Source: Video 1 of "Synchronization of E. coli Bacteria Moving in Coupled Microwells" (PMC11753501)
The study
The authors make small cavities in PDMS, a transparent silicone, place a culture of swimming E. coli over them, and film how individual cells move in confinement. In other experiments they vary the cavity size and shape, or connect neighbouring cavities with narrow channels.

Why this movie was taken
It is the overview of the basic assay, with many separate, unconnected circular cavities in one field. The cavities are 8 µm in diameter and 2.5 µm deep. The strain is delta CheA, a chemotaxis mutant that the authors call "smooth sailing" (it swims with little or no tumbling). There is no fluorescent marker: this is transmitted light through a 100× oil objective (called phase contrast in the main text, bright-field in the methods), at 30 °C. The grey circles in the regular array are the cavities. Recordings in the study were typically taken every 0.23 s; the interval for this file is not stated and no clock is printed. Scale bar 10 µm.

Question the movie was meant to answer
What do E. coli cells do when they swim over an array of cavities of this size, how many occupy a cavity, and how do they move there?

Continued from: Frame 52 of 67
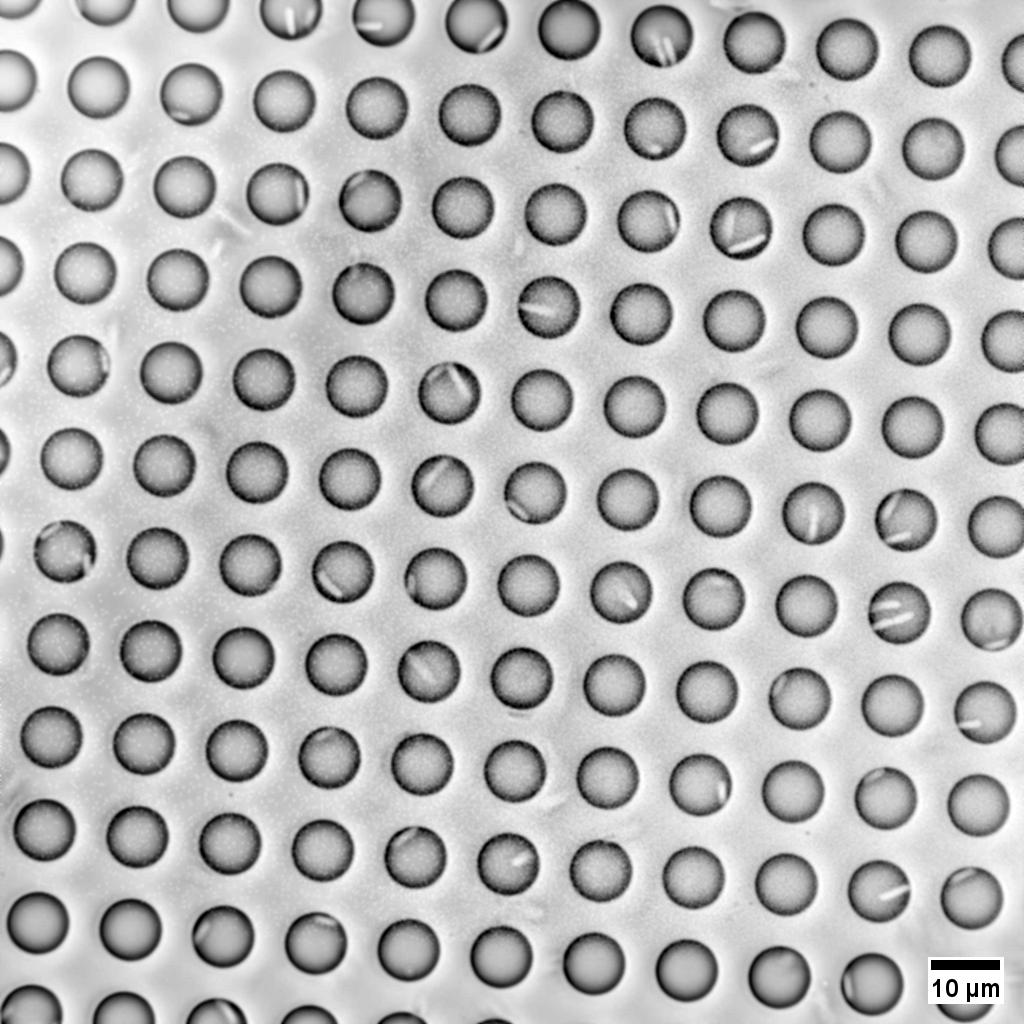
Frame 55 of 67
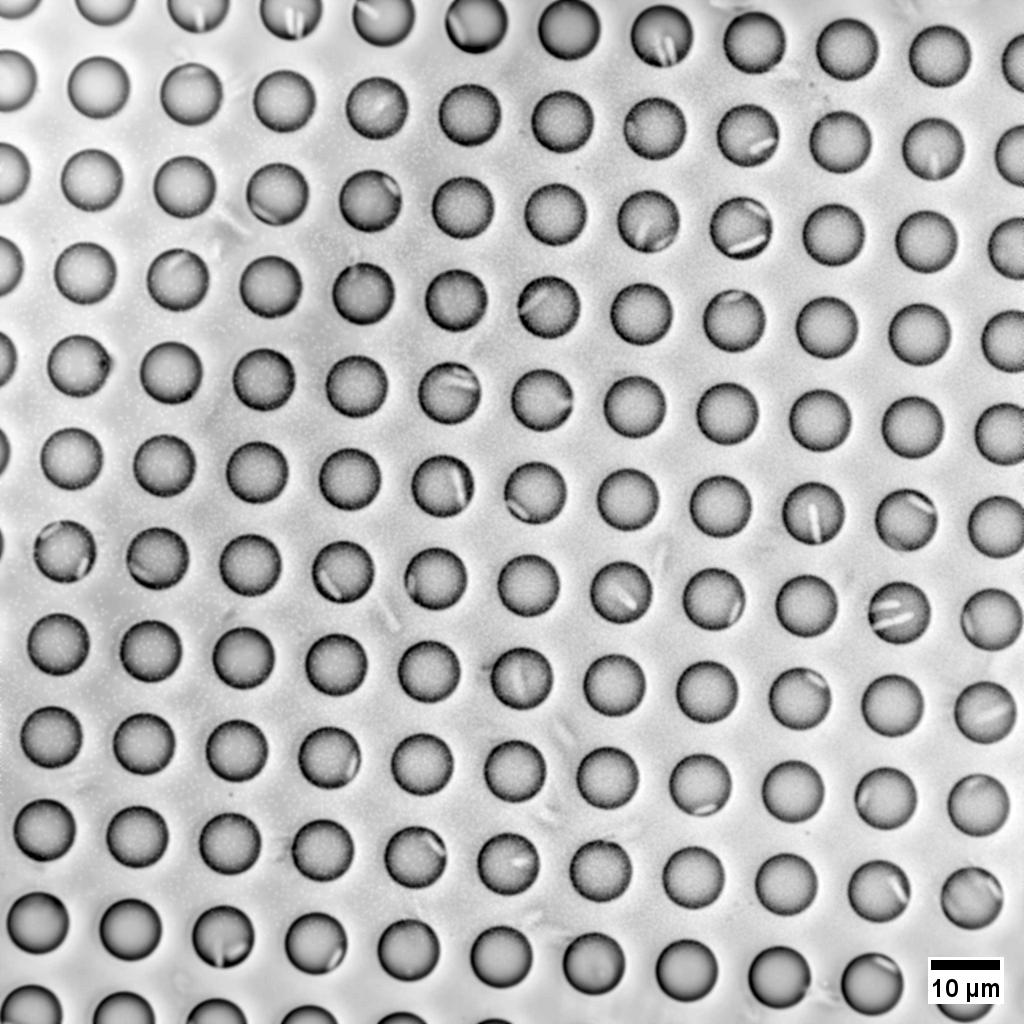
The long chord-like CheA-less cell finishes its third lap and goes on, moving from upper left over the top to the right wall at the same roughly 43° per step, so its circuit is sustained. In the cavity just above, a pair again turns clockwise: the inner rod swings through more than 90° while its partner stays near the top, and both end up side by side at the upper right. A few cavities away, another runner goes from the left over the top to the upper right past an adhered rod.

Entry can set up circulation quickly: a cell poking over a right rim draws inside and turns clockwise onto the right wall in three steps.

Two cells turn the other way. A lone runner that had circled clockwise to the top backs up from there to the left wall, about 40° per step, without a visible pause. One rod with an end at the left wall pivots about 50° counterclockwise, with no entry seen in this interval. Exceptions are therefore not tied to arrival. Elsewhere, a rod shortens to a compact spot and then lengthens again, probably by tilting. New cells appear in several other cavities.

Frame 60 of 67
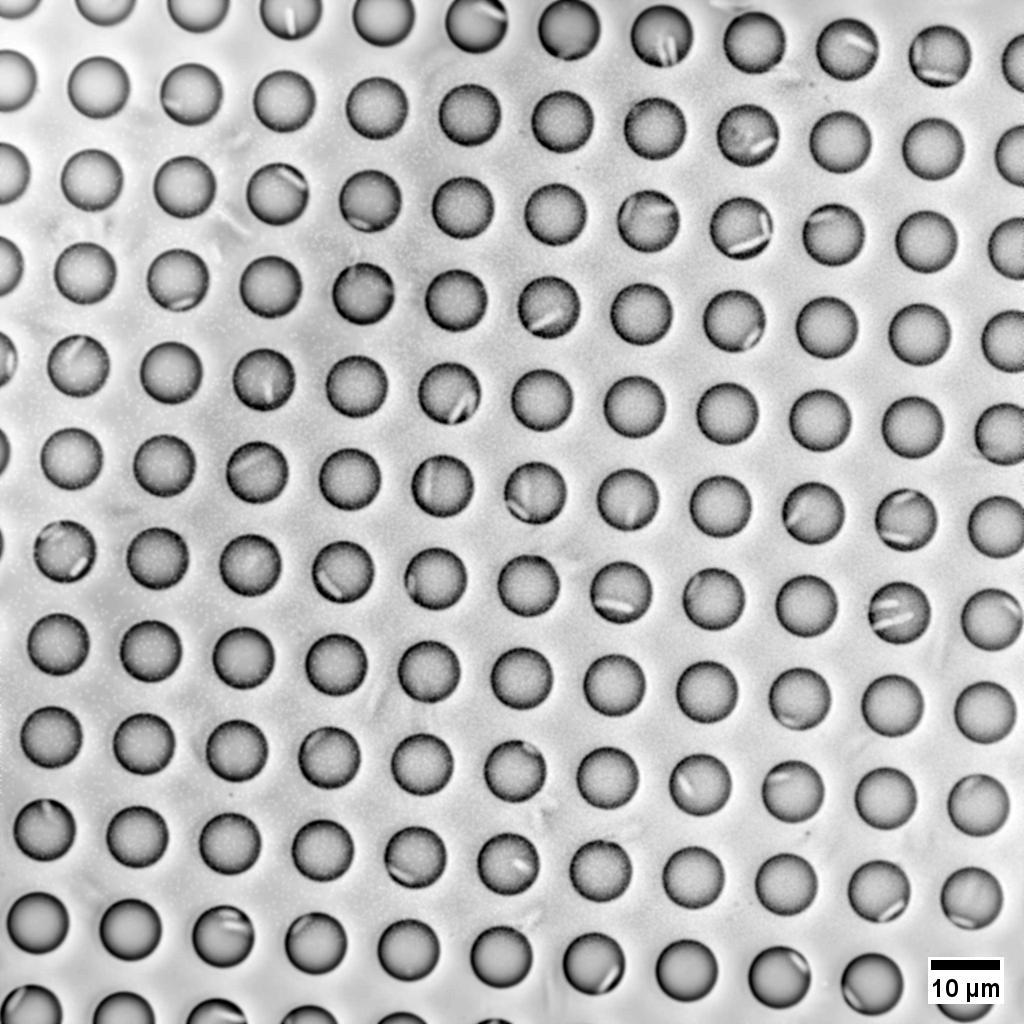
The CheA-less cells show that a close pair can circulate as a unit. The two rods that lined up at the upper right stay parallel and sweep together to the lower right, about 20° per step. In the cavity below, the long chord-like cell keeps nearly 40–45° per step, from right wall through bottom to left, nearing the end of its fourth lap. The pair's slower pace may reflect extra drag or flagellar interference, though individual speeds also vary. Three lone wall-runners nearby each cover close to half the circuit, all clockwise.

Arrivals mostly join the same turning: a dark spot at one right rim gives way to a rod that turns clockwise, again consistent with end-on entry, and a faint rod appears in an empty cavity and pivots clockwise. Two other newcomers instead move counterclockwise over the top, and the runner that had backed up continues to the bottom before it is lost.

The rod held by one end toward the lower right swings again, so that it now lies along the bottom wall. Its two stepwise swings fit attachment at one pole with the rest of the body free to move, while several other rods remain fixed.

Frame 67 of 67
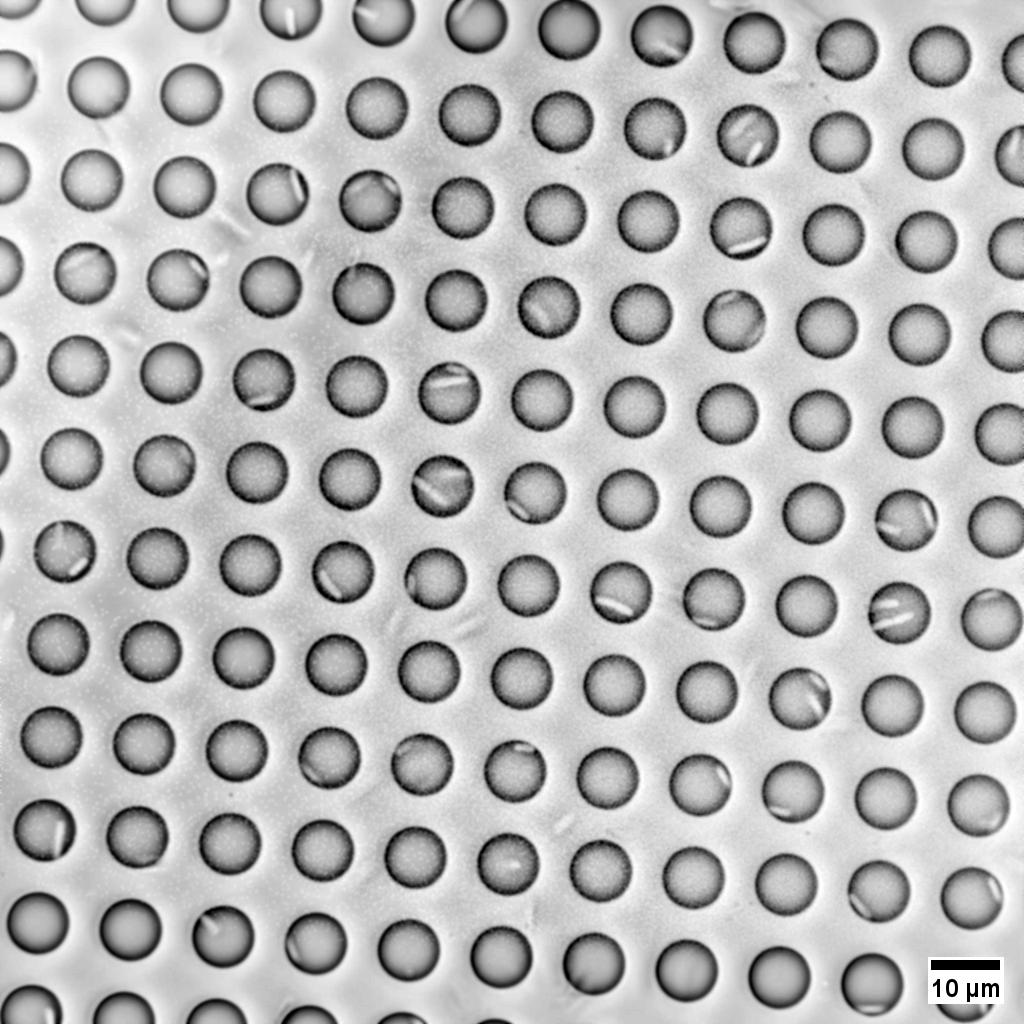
The longest-tracked CheA-less swimmers end the movie still circulating. The chord-like cell is more than halfway through its fifth lap at about 43° per step, even as a second rod appears in its cavity. The parallel pair above goes from lower right through the bottom and left to the top, about 35° per step, so their association outlasts half a circuit. Near the left of the array, two lone wall-runners keep a similar pace, and a newcomer joins the wall clockwise within a few frames.

Counterclockwise motion remains the minority course: one newcomer goes from the top past the left wall and ends pinned at the bottom, and another fades at the left. The rod that had pivoted counterclockwise at a left wall swings back clockwise.

Circulation also ends. One runner stalls at the right wall, while another goes over the top, lingers at the upper right and then appears outside that rim, a directly visible exit. A rod pushed end-on into the bottom wall rocks both ways before lying along it.

Overall, most cavities are empty or hold one cell. Persistent thrust, wall guidance and surface-induced turning probably sustain the mainly clockwise circuits, but confinement stays leaky.

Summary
The ΔcheA E. coli cells keep pushing forward because, without CheA, their flagellar motors should rarely switch. An 8 µm wall intercepts them almost at once. Most mobile cells then circulate clockwise in this view. Probably the wall guides them while drag near the cavity floor or roof, acting oppositely on bundle and body, sets the direction. Non-tumbling E. coli are known to circle clockwise near a solid surface (PMC4438609).

If the interval is 0.23 s, the movie lasts about 15 s. Wall-runners mostly moved 25–45° per frame. The first full laps were closed by about frame 11, and one chord-like cell made about four and a half laps over frames 28–67, each near 1.9 s. Confinement leaked throughout: cells crossed rims, joined the wall within a few frames, stalled, tilted or left. A few rods stayed fixed. One of them held its place until frame 43, then swung in two steps (frames 44–45 and 58–59) about one end, as if attached by a single pole. Another cell, stalled for about fifteen frames, moved off after a newcomer slid past (frames 36–37). Company was tolerated: parallel pairs turned together, and up to four cells shared one cavity (frame 35).

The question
Cells enter, circle along the wall or pivot across the interior, and leave, some within one or two frames and others only after several laps. About two-fifths of cavities appear occupied at any time; most of these hold one cell, several hold two, and three or four is rare. Clockwise motion dominates throughout, about nine in ten clear single-cell wall steps. The counterclockwise minority is real and persistent: one cell made about one and three-quarter laps that way (frames 17–38), and at least four clockwise runners turned counterclockwise (near frames 30, 36, 47 and 54).

The movie answers what cells do and how they move clearly, and occupancy partly. Faint or tilted cells blur counts, identities can be lost between frames, and the unstated interval leaves speeds and residence times conditional. The shorter-arc reading is safe: in the study's Supplemental Video 2, a single cell in the same size of cavity advances clockwise only about 12° per frame. Flagella and depth are unseen, so the mechanism is inferred.

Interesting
1. Circulation shares one direction. A cavity closed at only one end would offer one dominant horizontal surface, so swimmer chirality could break the symmetry. The bias is very likely real; its cause is moderately supported. Test: lid the cavities and vary their depth while tracking cell height; exceptions should swim nearer the opposite surface.

2. Cells without CheA still change direction. In one, the body swung counterclockwise around an end pinned at the wall before running back (frames 34–48); another turned from counterclockwise to clockwise after jamming (frames 8–14). E. coli lacking CheY reverse after jamming as the flagellar bundle rolls round the body, with no motor switching (PMC7326100). That could explain these turns; confidence is moderate, since flagella are unseen and occupants could be replaced. Test: label flagella and film faster.

3. Side-by-side pairs circulate together. One pair averaged about 27° per frame (frames 15–34), though its shorter member covered 40–45° when apart; another also averaged 27° (frames 55–67), while a lone cell there earlier covered about 33°; a third moved about 36° (frames 1–7). A faster cell may be held to its partner's pace by contact or flagellar coupling. Three pairs give low to moderate confidence. Test: compare each cell's speed alone and paired.

